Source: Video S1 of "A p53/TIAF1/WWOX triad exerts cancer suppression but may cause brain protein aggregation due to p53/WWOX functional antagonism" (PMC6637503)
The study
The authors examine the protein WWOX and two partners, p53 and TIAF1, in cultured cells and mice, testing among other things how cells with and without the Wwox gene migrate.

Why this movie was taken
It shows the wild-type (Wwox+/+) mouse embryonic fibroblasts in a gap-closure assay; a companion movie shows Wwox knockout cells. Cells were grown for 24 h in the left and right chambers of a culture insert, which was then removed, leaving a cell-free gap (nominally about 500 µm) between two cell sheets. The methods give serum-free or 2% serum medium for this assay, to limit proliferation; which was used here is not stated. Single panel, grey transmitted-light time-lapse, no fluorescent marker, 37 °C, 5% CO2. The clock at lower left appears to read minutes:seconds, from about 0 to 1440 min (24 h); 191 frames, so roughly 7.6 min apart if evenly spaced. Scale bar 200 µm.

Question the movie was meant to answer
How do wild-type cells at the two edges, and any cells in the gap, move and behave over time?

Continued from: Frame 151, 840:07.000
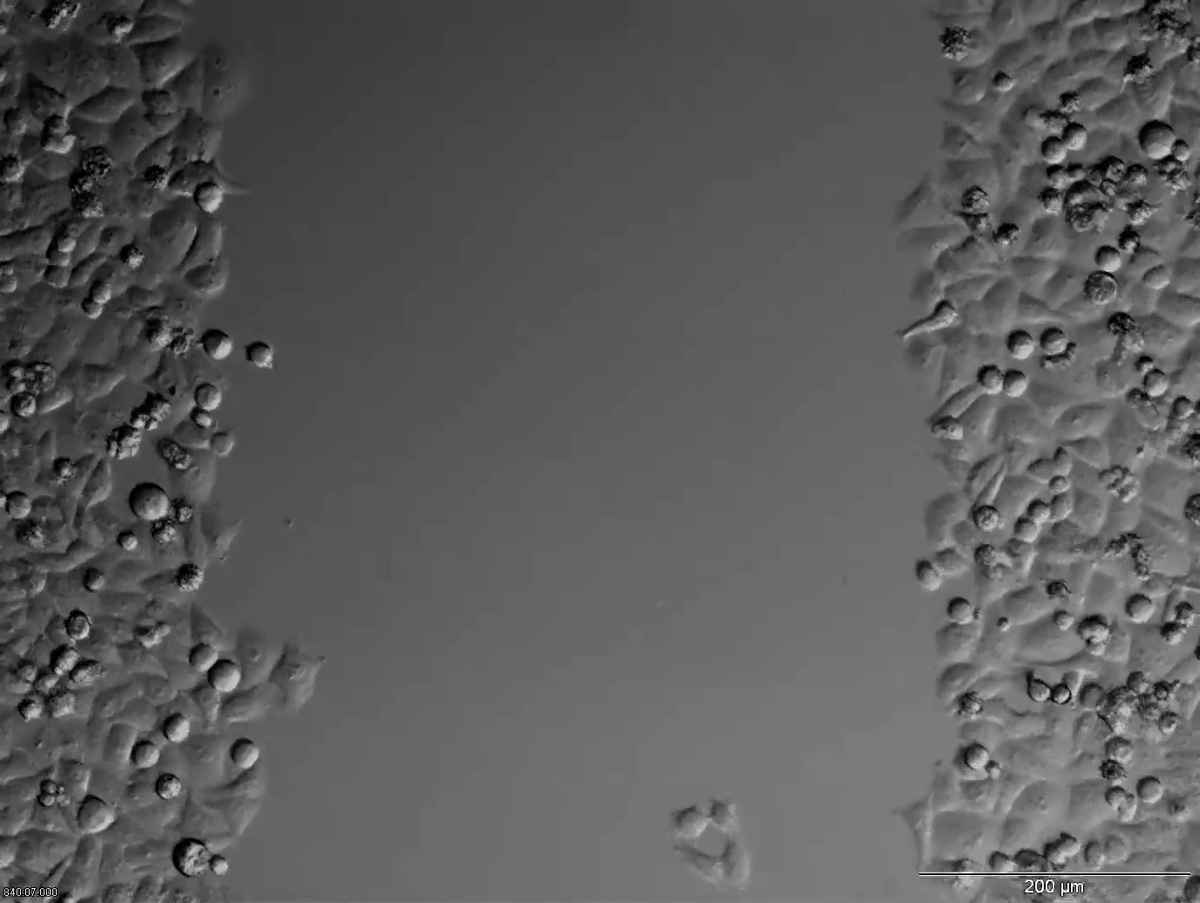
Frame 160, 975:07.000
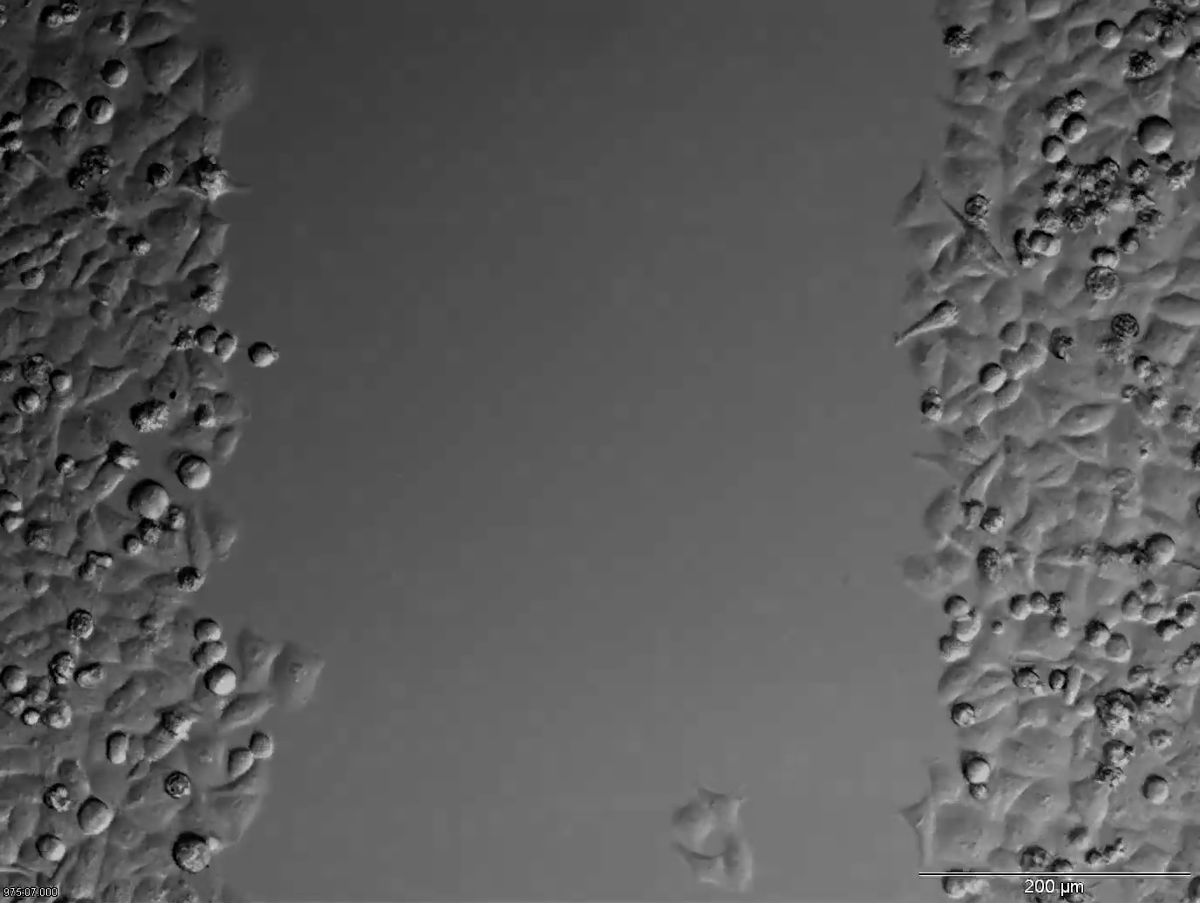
At about 39.5 h, the wild-type sheets still complete mitosis faster than they gain ground, and the gap is about 490 µm wide. Near the right edge, one flat cell rounds up within about 30 min, becomes two by about 75–90 min and flattens again about 30 min later, so adhesion can be released and rebuilt in about two hours. Lower on that edge, another flat cell rounds and divides. The newly rounded lower-left margin cell also becomes two, settling that as mitosis.

Re-spreading gives the clearest advance: a round right-edge cell flattens within about 30 min, moving its margin roughly 10 µm gapward. A rough cell higher up shifts toward the gap as its neighbour rounds and divides, so displacement may contribute.

The contracted upper-right clump stretches back into a long spindle within about 30 min and holds. The four free cells spread closer together, narrowing their ring without travelling. The former triangular cell, round for about 16 h, remains undivided while its immediate neighbour divides, favouring a cell-specific failure over local conditions.

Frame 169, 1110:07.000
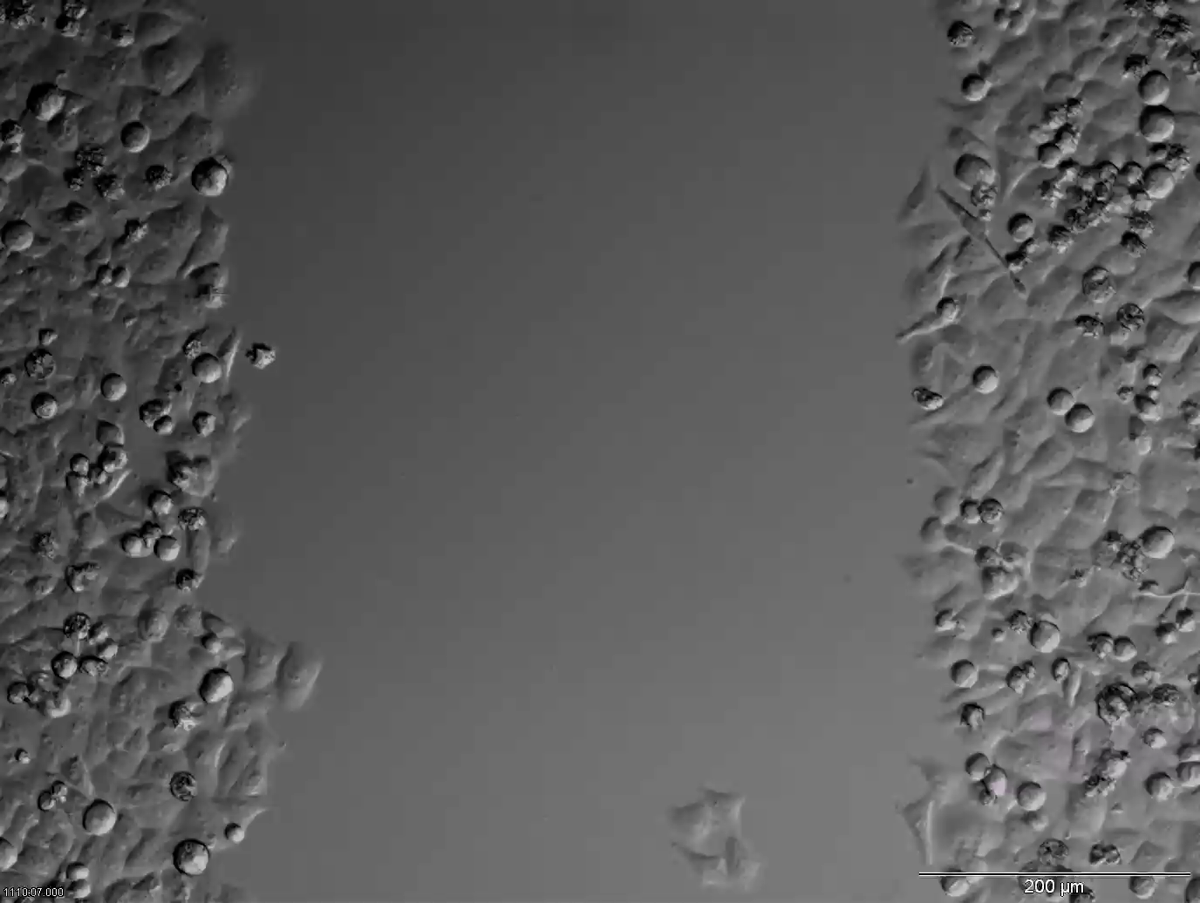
At about 42 h, wild-type cells still cycle through mitosis and reattachment while the sheets barely move, and the gap is about 490 µm wide. Inside the right sheet, a flat spindle cell rounds up within 15 min and stays round and undivided for two hours; late on, a flat neighbour balls up against it, so the resulting pair is two separately rounded cells, not daughters. On that edge, a flat cell rounds within about 45 min, divides by about 90 min and then starts to re-spread, repeating the release and rebuilding of adhesions. At the lower left, postmitotic-looking pairs flatten into the margin, but the foremost cells gain nothing.

The former triangular cell, undivided and smooth for roughly 18 h, turns dark, rough and shrunken within about the last 30 min. Death after prolonged mitotic arrest is plausible, although contraction or blebbing can look similar here and no DNA marker tests it.

At the upper left edge, a rough cell loses its pointed processes and becomes large and round, perhaps entering mitosis. The upper-right spindle stays stretched, showing longer-lasting adhesion. The four free cells hold their ring without travelling.

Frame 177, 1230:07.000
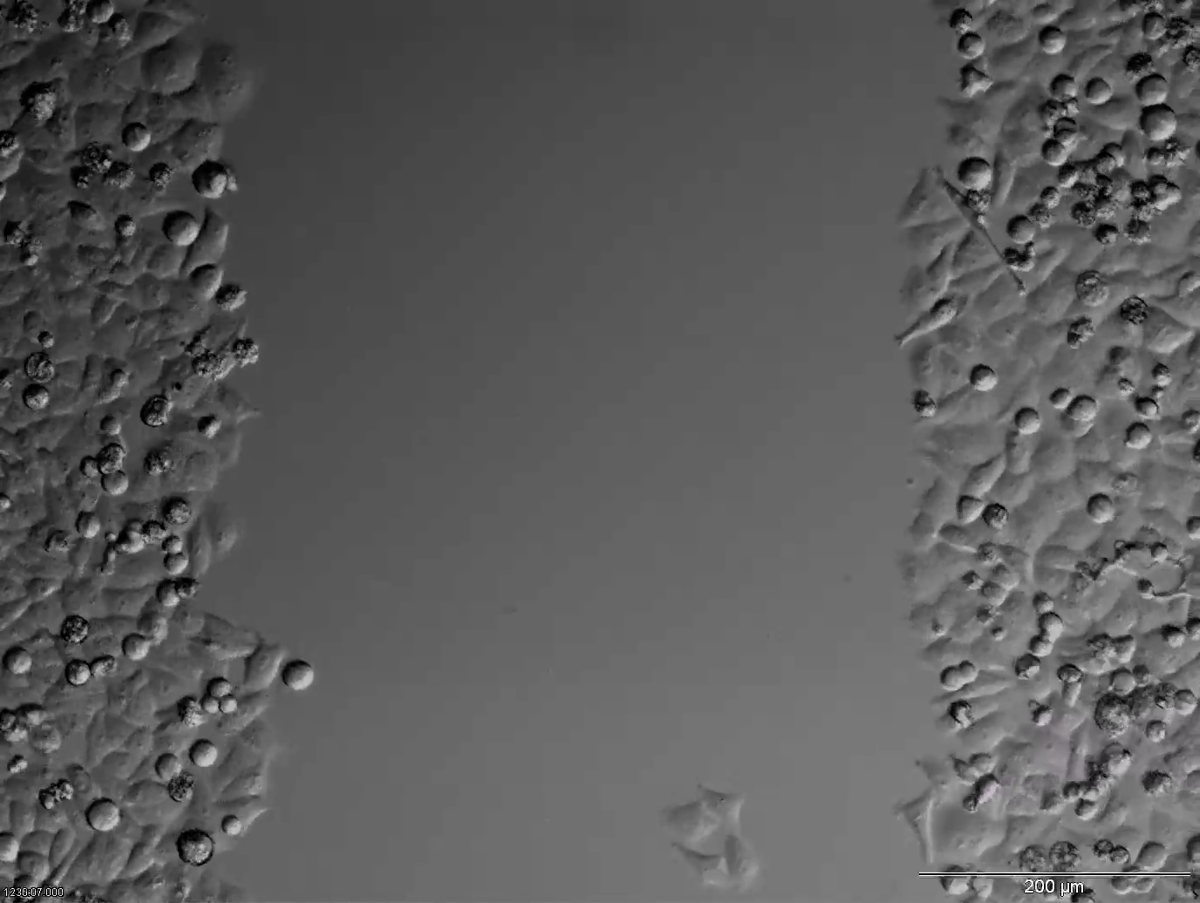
At nearly 44 h, mitotic-type rounding takes the front's foremost cell, and the gap is just under 490 µm wide. The flat lower-left cell furthest into the gap balls up within about 15 min, then stays smooth, round and undivided for the next hour. Mitotic entry is likely but not yet shown; its outer position is kept, but its spread adhesions are largely lost. Just behind that margin, a cell that has been round for about six hours splits into three round bodies within 15 min, fitting a delayed, multipolar division.

In the right sheet, one member of the round pair becomes two within about 30 min, two flat cells round up, and near the edge a round cell divides and its daughters largely flatten within the following 45 min. Deeper in, a large round cell becomes lobed within about 30 min and then flattens, fitting division, while a rough, beaded body beside it repeatedly changes shape without spreading.

The former triangular cell does not re-spread, and its rough body shifts about 10 µm back toward the left sheet, joining rough neighbours. That strengthens death over transient contraction, with displacement probably passive. A small pointed process lower on this edge gains only a few micrometres. The upper-right spindle and four free cells hold their positions.

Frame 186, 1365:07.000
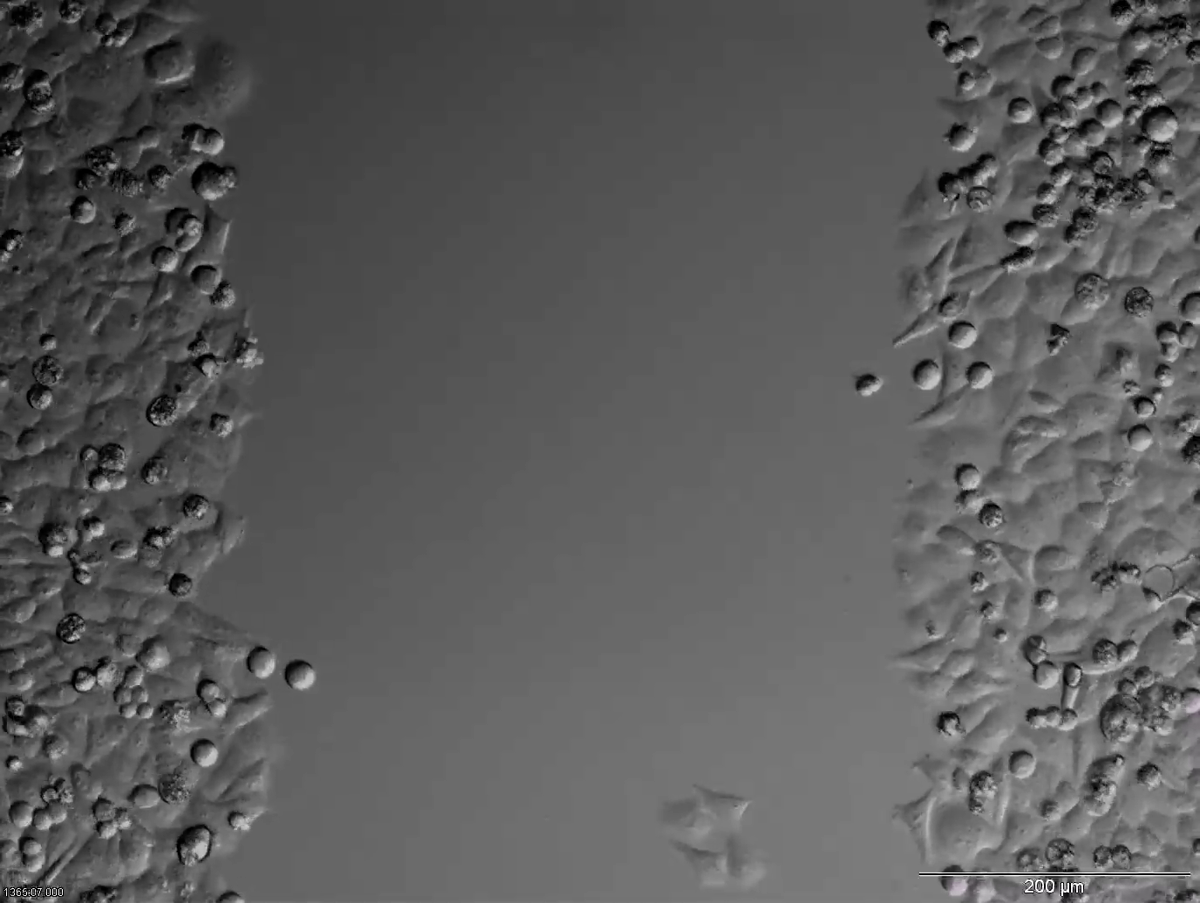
At about 46 h, the edges release cells and adhesions, and the gap is about 480 µm wide. The compact right-edge cell moves about 40 µm into the gap within a single 15 min step, then stays nearly put for the next 45 min. It remains rough and compact, with no spread front, and two flat neighbours have just rounded up beside it. Detachment and passive displacement therefore fit better than crawling.

The upper-right spindle collapses again within about 15 min, so its longer hold was still temporary. At the lower left, the foremost cell has been round and undivided for over three hours, and the cell behind it rounds up too; slow mitosis or lasting loss of adhesion remains possible.

Inside the right sheet, a round cell divides and its daughters flatten within about two hours. Elsewhere in that sheet flat cells round up, and other round cells give way to pairs, fitting mitosis. The rough, beaded body deeper in contracts into a clump without ever flattening, which favours a dying cell over a spreading one. The upper part of the sheet now carries a dense cluster of rough, rounded cells, so loss of attachment is outpacing re-spreading there. The four free cells reshape in place.

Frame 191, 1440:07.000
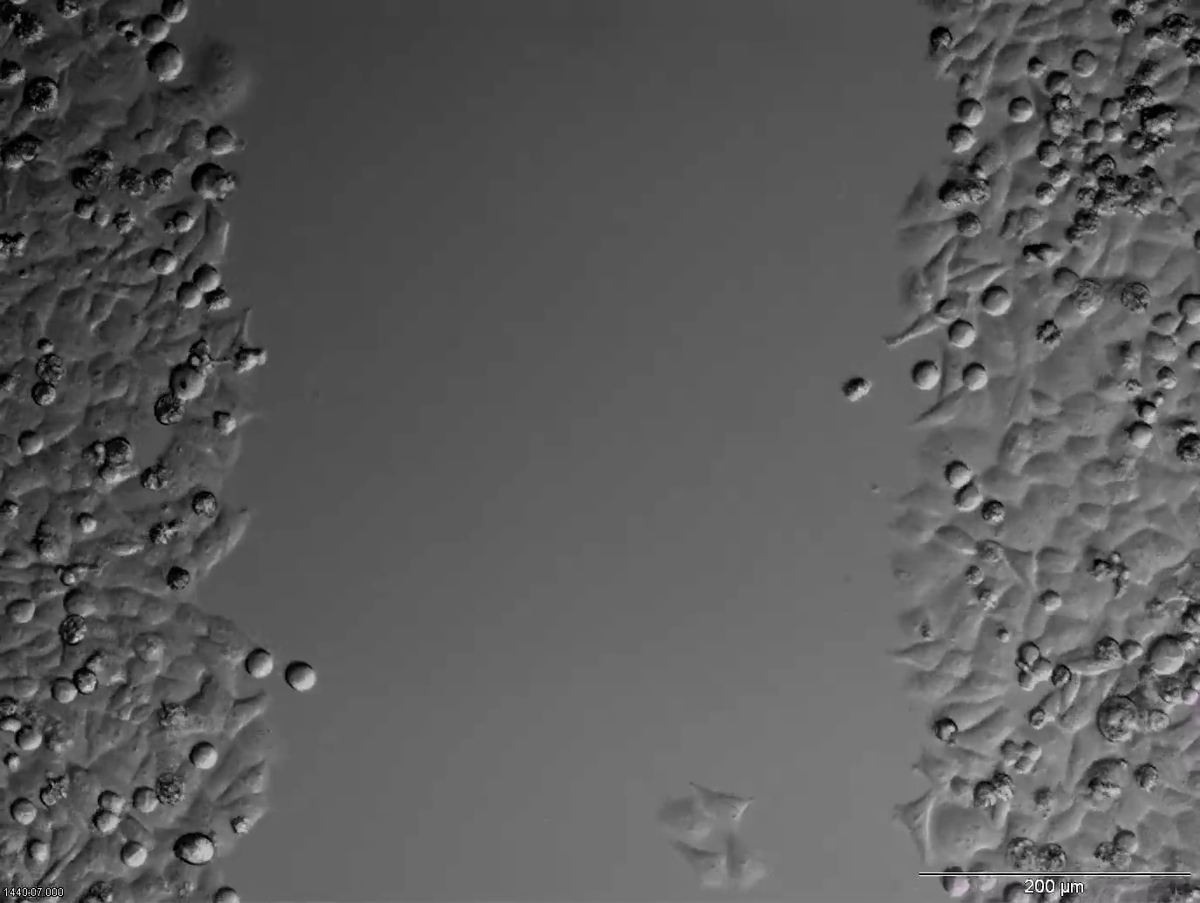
At about 47 h, the wild-type sheets finish with a gap still about 480 µm wide: over the whole recording each front has crept only some 35 µm while cells cycle and reshape largely in place. Since four free cells divided but barely travelled, weak migratory drive probably contributes alongside neighbour restraint; serum level remains unknown.

Mitotic-type rounding continues. At the upper left a broad flat cell balls up within about 15 min, and near the right edge another does so within about 30 min. Lower in the right sheet, a smooth round cell splits into three bodies of similar size, fitting another multipolar division. The two round cells nearest the detached cell have not divided; one rounded only recently, but the other has been round for about ten hours. The foremost lower-left cell is also undivided after more than four hours, so delay or lost adhesion remains possible there.

The detached cell shifts a little under 10 µm farther into the gap but stays rough and unspread, which favours passive drift. A right-edge spindle extends its tip only a few micrometres, without its body following.

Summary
Removing the insert frees one side of each edge cell, which should let actin protrusion and new adhesions pull the sheet forward. Here the wild-type fibroblasts mostly cycled in place. The clock restarted midway, so the recording spans about 47 h. The gap narrowed slowly and fairly steadily from roughly 555 to 480 µm, so each front gained about 35 µm, under 1 µm/h; the left front did most of this in the first half and the right in the second. The creep was shared along both edges, but cells deep in the right sheet moved only 2-3 µm, so it came mainly from the margins.

In the first 8 h edge cells spread margins while their bodies stayed put. At 15-18 h one left-edge cell sent out a process and drew its body in, then stalled and balled up by 23 h. Much of the visible edge gain came from re-spreading after division, while mitotic rounding repeatedly cost the front its adhesions. Two free cells attached within 4 h, divided between about 33 and 36 h, and their four progeny barely travelled. Late on, rough rounded cells gathered in the upper right sheet, the lower-left foremost cells rounded up, and one right-edge cell moved into the gap, probably detached. The fronts never met.

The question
Partly answered. Wild-type edge cells protruded, retracted, rounded up, divided and re-spread, but neither sheet advanced rapidly; comparing first-run 00:07 with second-run 1440 shows the gap largely open. Directed steps were individual and brief, as at first-run 885-1080. Cells in the gap spread and multiplied without migrating (first-run 885, second-run 840 and 1440); the rough cell in the gap at 1440 came from the right edge and probably drifted.

The knockout companion movie differs clearly: in 24 h its gap closed about 115 µm, against about 37 µm here over the first 23 h, and cells well behind its edges flowed toward the gap too. That agrees with faster Wwox-knockout fibroblasts reported in coculture (PMC8211909). But these are single fields, and the knockout sheets started denser with a narrower gap, so density and medium must be matched before crediting Wwox. Nuclei are unlabelled and serum level is unknown; a later study with the same insert assay says 2% serum did not support division (PMC8211909), so the frequent divisions here sit awkwardly with low serum as the cause of slow migration.

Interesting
1. Free cells divided but did not travel. Neighbour restraint cannot explain this alone, so migratory drive or substrate grip may be weak. I am confident of the behaviour, not the cause. Test: add PDGF or serum, vary fibronectin, and track sparse cells of both genotypes.

2. Mitosis often looked abnormal. Several round cells, some oversized, split into three bodies at once (first-run 1185, second-run 285, 1200 and 1410), and at 285 all three flattened separately. Others stayed round for hours: one divided after just over three, one after about six, while one round for about 18 h and one for about 27 h turned rough without dividing. Polyploidy with multipolar spindles is a plausible cause of the three-way splits; it is rare in tetraploid p53-normal fibroblasts and common without p53 (PMC3208627). Confidence is fairly high for three-way splitting, moderate for delayed division, low for arrest, since loss of adhesion or death could look similar. Test: image labelled histone and tubulin with a caspase reporter, measure DNA content and p53 activity, and compare genotypes.

3. A right-edge spindle cell, later a clump, repeatedly stretched and collapsed, often within 15-30 min, once pulling its gap-side end back about 50 µm. This suggests adhesions failing under actomyosin tension. Confidence is moderate, because its identity is uncertain between frames and it may be more than one cell. Test: label paxillin and myosin, measure traction forces, and inhibit ROCK or myosin II.

